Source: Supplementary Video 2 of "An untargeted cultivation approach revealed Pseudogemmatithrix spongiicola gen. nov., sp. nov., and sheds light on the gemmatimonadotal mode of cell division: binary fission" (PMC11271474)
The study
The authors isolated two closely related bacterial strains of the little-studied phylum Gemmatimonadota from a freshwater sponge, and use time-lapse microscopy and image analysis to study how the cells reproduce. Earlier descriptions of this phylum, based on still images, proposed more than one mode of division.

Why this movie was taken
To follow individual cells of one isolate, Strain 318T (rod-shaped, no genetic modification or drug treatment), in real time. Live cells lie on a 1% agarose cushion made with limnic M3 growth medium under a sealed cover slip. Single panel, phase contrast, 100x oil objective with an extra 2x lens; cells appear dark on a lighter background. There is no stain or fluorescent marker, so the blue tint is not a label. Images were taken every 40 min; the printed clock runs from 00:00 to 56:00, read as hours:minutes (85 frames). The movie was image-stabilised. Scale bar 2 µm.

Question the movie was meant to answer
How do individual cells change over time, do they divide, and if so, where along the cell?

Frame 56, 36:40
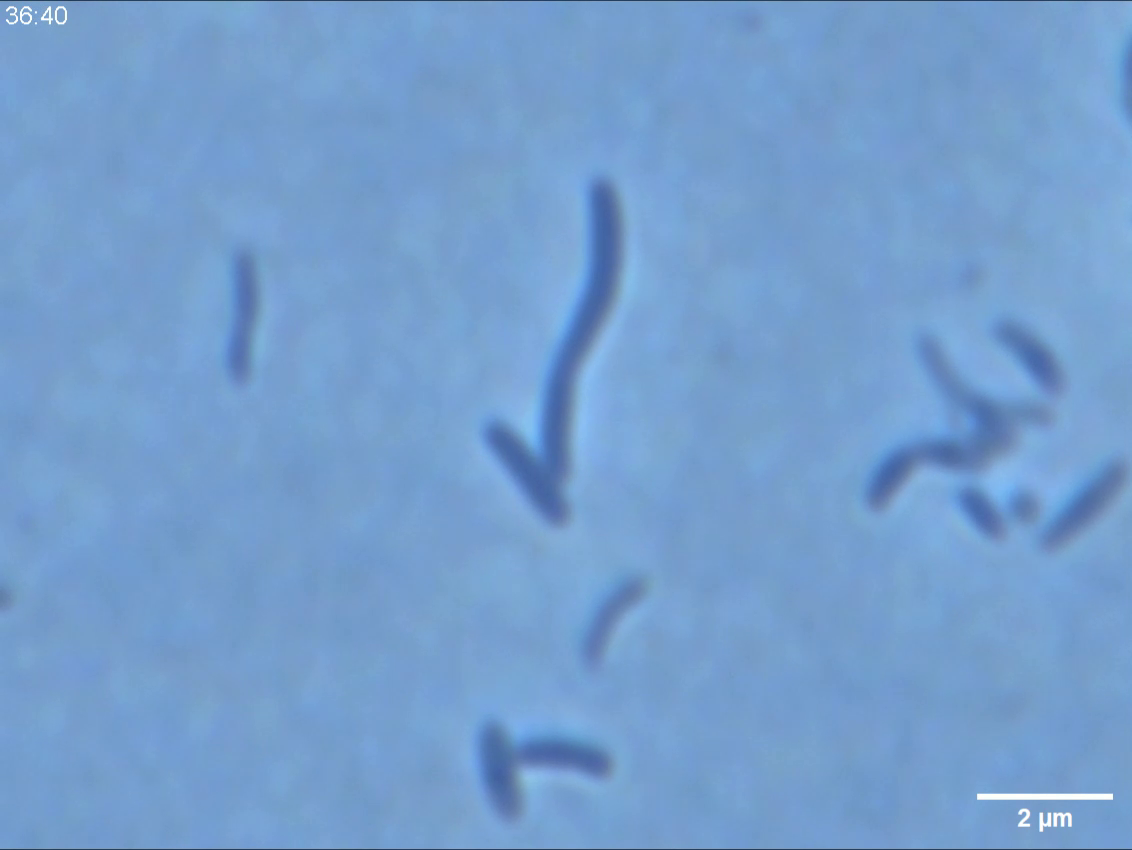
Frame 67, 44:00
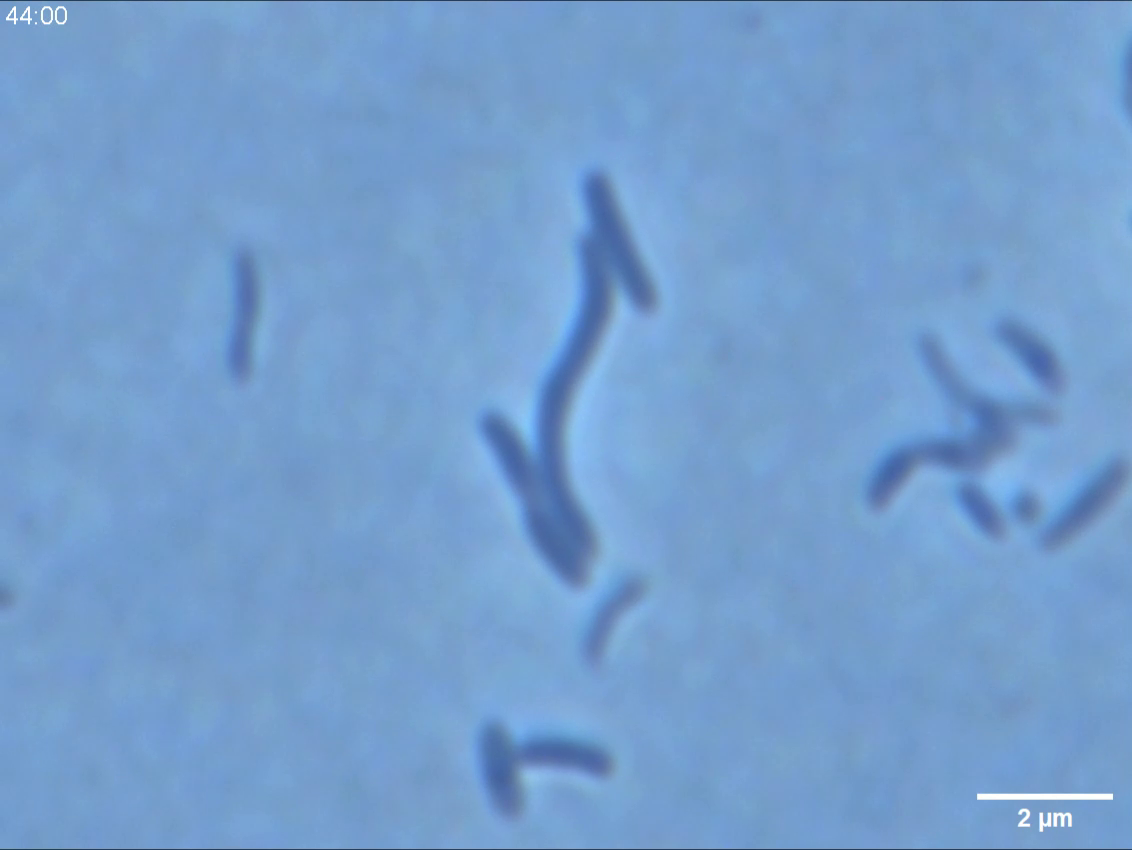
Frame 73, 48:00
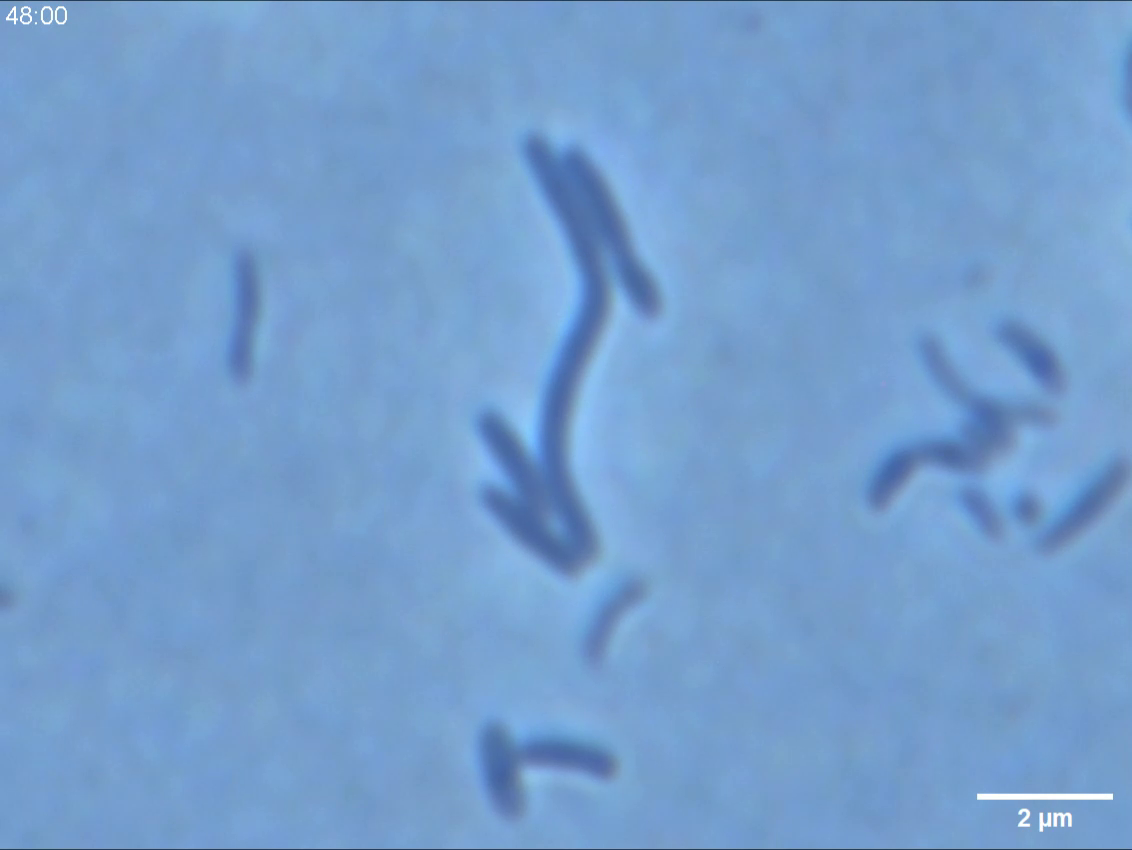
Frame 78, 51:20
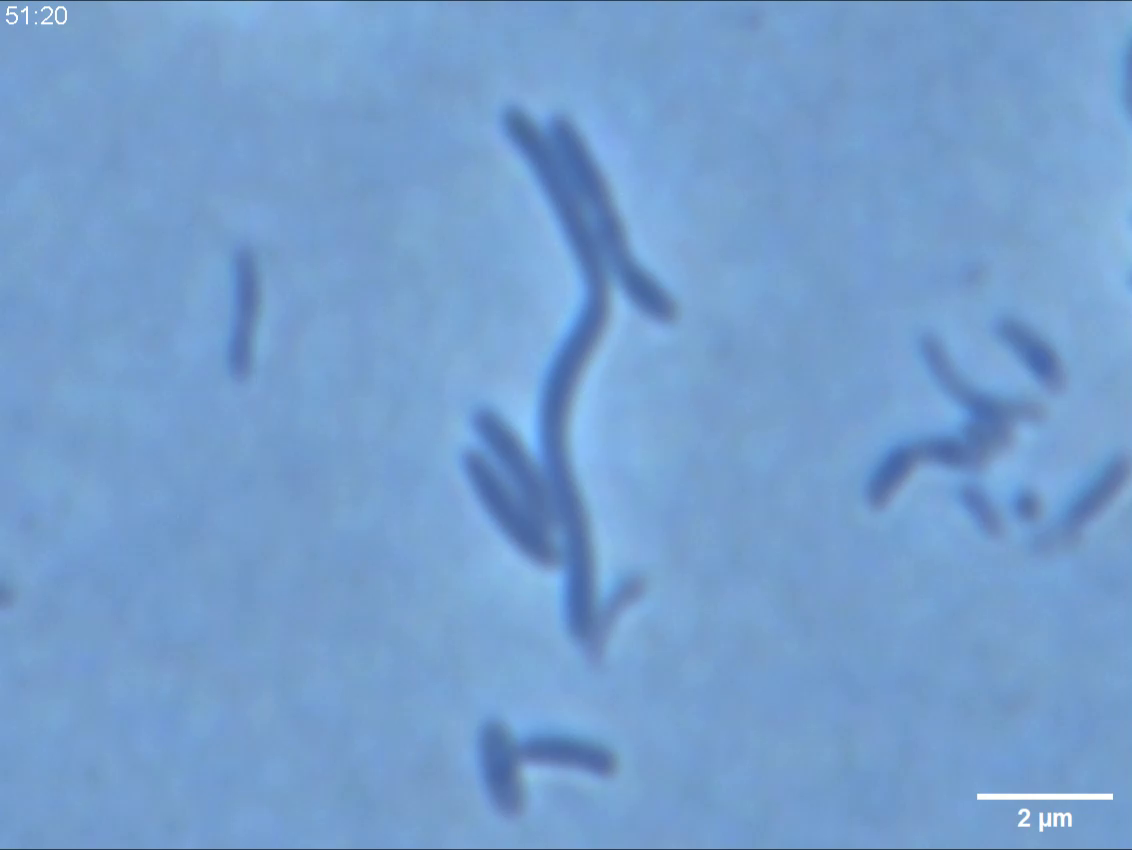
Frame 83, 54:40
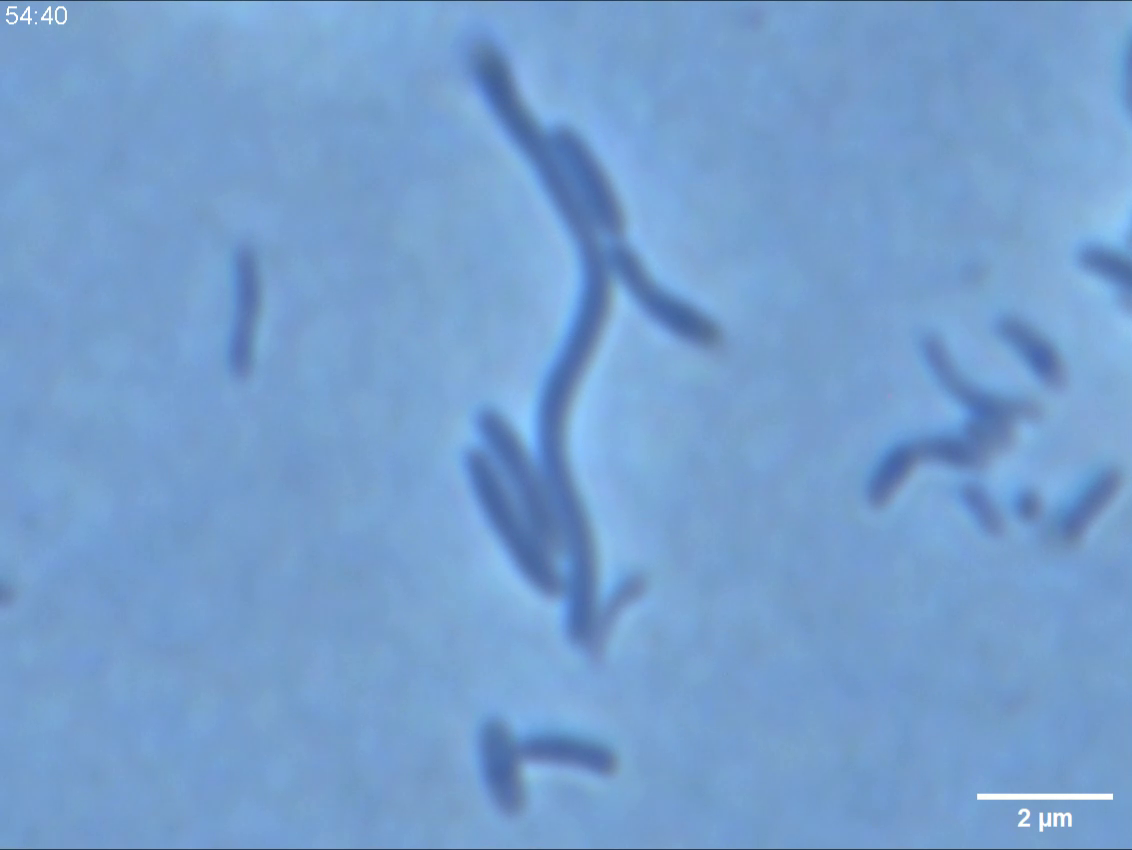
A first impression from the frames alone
Septa cut off terminal rods of similar length, first at one end and then the other, as if placed at a set distance from a pole. Seen: the founder divides about 1.5 µm from its lower pole (clear at 33:20). The long daughter then divides about 1.8 µm from its opposite pole (40:40-41:20). A notch appears about 1.9 µm from the upper end at 55:20-56:00, when the cell is about 9 µm long. As a fraction of parent length these fall from about 30% to 20%, while the absolute distance changes little. All products have nearly full width, so this is not budding. Established: rods with Min oscillation or nucleoid occlusion usually divide near midcell, while filaments can divide near their ends. Inference: septum placement may follow distance from a pole or the edge of a terminal nucleoid. In still images, such unequal pairs could be mistaken for budding. The third case is only probable, because the notch lies beside a sibling's tip.

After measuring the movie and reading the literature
Long rods divide off-centre, releasing short end-rods
In one family of this bacterium, a long cell pinched off a short normal-width rod near one end and then one near the other, but two complete events do not show a set distance, and the paper already plots off-centre division of long cells among 300 cells.

What could not be tested comes first. The cause of septum placement is invisible here, since nothing marks DNA or the division ring; only one family of cells was followed; and the other movie offers no isolated long cell to follow.

What is seen: a founder rod lengthens and, at 33:20, divides near its lower end, 1.46-1.57 µm from the pole of a 5.3-5.5 µm parent. The long daughter then divides near the opposite end, 1.80 µm from the pole of a 5.94 µm parent. That is 2 of 2 completed off-centre divisions, one at each end. A third notch appears in the last two frames about 2.2 µm from the upper tip of a 9.7-10.0 µm cell. Its free edge narrows while the neighbouring sibling barely moves, which argues against pure overlap. Yet similar pale spots occur elsewhere on the cell and a re-centred axis slid onto the sibling in those frames. I call it probable. Products are nearly full width, and 3 of 3 divisions of short rods descended from the released ends lie near the middle, so budding is excluded for this family.

The set-distance reading fails. In the two completed events the fraction is flat (0.28, 0.30) and the distance rises; the claimed fall in fraction comes only from the probable third. Reading 37 asymmetric dots of the paper's Fig 7C by eye gives an exponent of 0.62 (0.41-0.88), where a set distance predicts 0 and a set fraction 1. The length classes alone are less decisive: yellow 0.79 (0.57-1.03), grey 0.53 (0.03-1.68), or 1.10 (0.39-1.93) without an outlier. Fraction varies less than distance in each set. Set distance is therefore disfavoured, while stepped fractions remain open. The classes were drawn by visual inspection, so these slopes are rough.

The paper reports the finding. Fig 7B shows these very cells, marking the first division as asymmetric and the released rods' divisions as symmetric. Fig 7C-E plot 300 cells, and the text places cells over 5 µm near 1/3 and those over about 8 µm near 1/4, with no Min genes found. Fig 8B shows separate DNA masses in some rods, so DNA spacing is possible but not shown.

The nearest outside work, PMC9233674, finds E. coli filaments pinching off newborns of consistent mean length mainly toward the poles. Only the order of ends in one family is left as new, too little to support a rule.

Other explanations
Placement rules: (a) stepped fractions by length class, as the authors draw them: for, 0.28 and 0.30 near 1/3 to 1/4, then about 0.23, and the yellow class compatible with exponent 1; against, pooled exponent below 1. About 50%. (b) An intermediate rule, distance rising less than in proportion: for, pooled exponent and 3 movie events (exponent 0.58, n=3, third probable); against, may come from pooling classes. About 40%. (c) Set distance from a pole (first reader): for, movie range only 1.5-2.2 µm and the all-grey interval nearly reaches 0; against, distance rises at each event and Fig 7C daughters span about 1.1-5.2 µm. About 10%.
Mechanism, separate question, all untested: nucleoid spacing or edges (Fig 8B DAPI shows one or two separate DNA masses per rod, a check, but no long dividing cells); ParA-like proteins (authors' suggestion); Min oscillation unlikely since no Min genes were found.
Overlap or halo as the third notch: about 30%, raised because re-centring failed there. Budding: under 3%, products are nearly full width and 2 of 2 released rods later divide.

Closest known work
PMC11271474 (source, opened): same cells and population plot; differs only in not following which end divides next or testing set distance. PMC9233674 (opened, passages; nearest outside): uropathogenic E. coli filaments pinch off newborns of quite consistent mean length (4.66-5.08 µm, with wide SDs), about 75% of first divisions are away from midcell and mainly toward the poles, initial rings prefer about 1/4, 1/2, 3/4, and later newborns come from closer to the poles. Same pattern; different organism, much longer filaments after infection. PMC6018433 (opened, passages): E. coli model with a characteristic length and preferential near-pole division of filaments. PMC9839882 (not opened, search summary only): asymmetric division of filaments under antibiotics. Left as new: only the order of ends in one family.

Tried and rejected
Set pole distance: not supported. Extra rod at the lower end (frames 66-74) as another release from the long cell: frame-by-frame crops and Fig 7B's yellow pin favour the first released rod dividing symmetrically. Overlap as cause of the third notch: free-edge test favours a real constriction, but re-centred axis failed in frames 84-85, so left probable. Free-edge and axis brightness as general septum detectors: not specific, as they give peaks where no division followed. Major-axis lengths: discarded, they include touching cells and underestimate curved ones. Movie S1: no measurable long-cell division. Search for Gemmatimonadota follow-up: only the source returned.

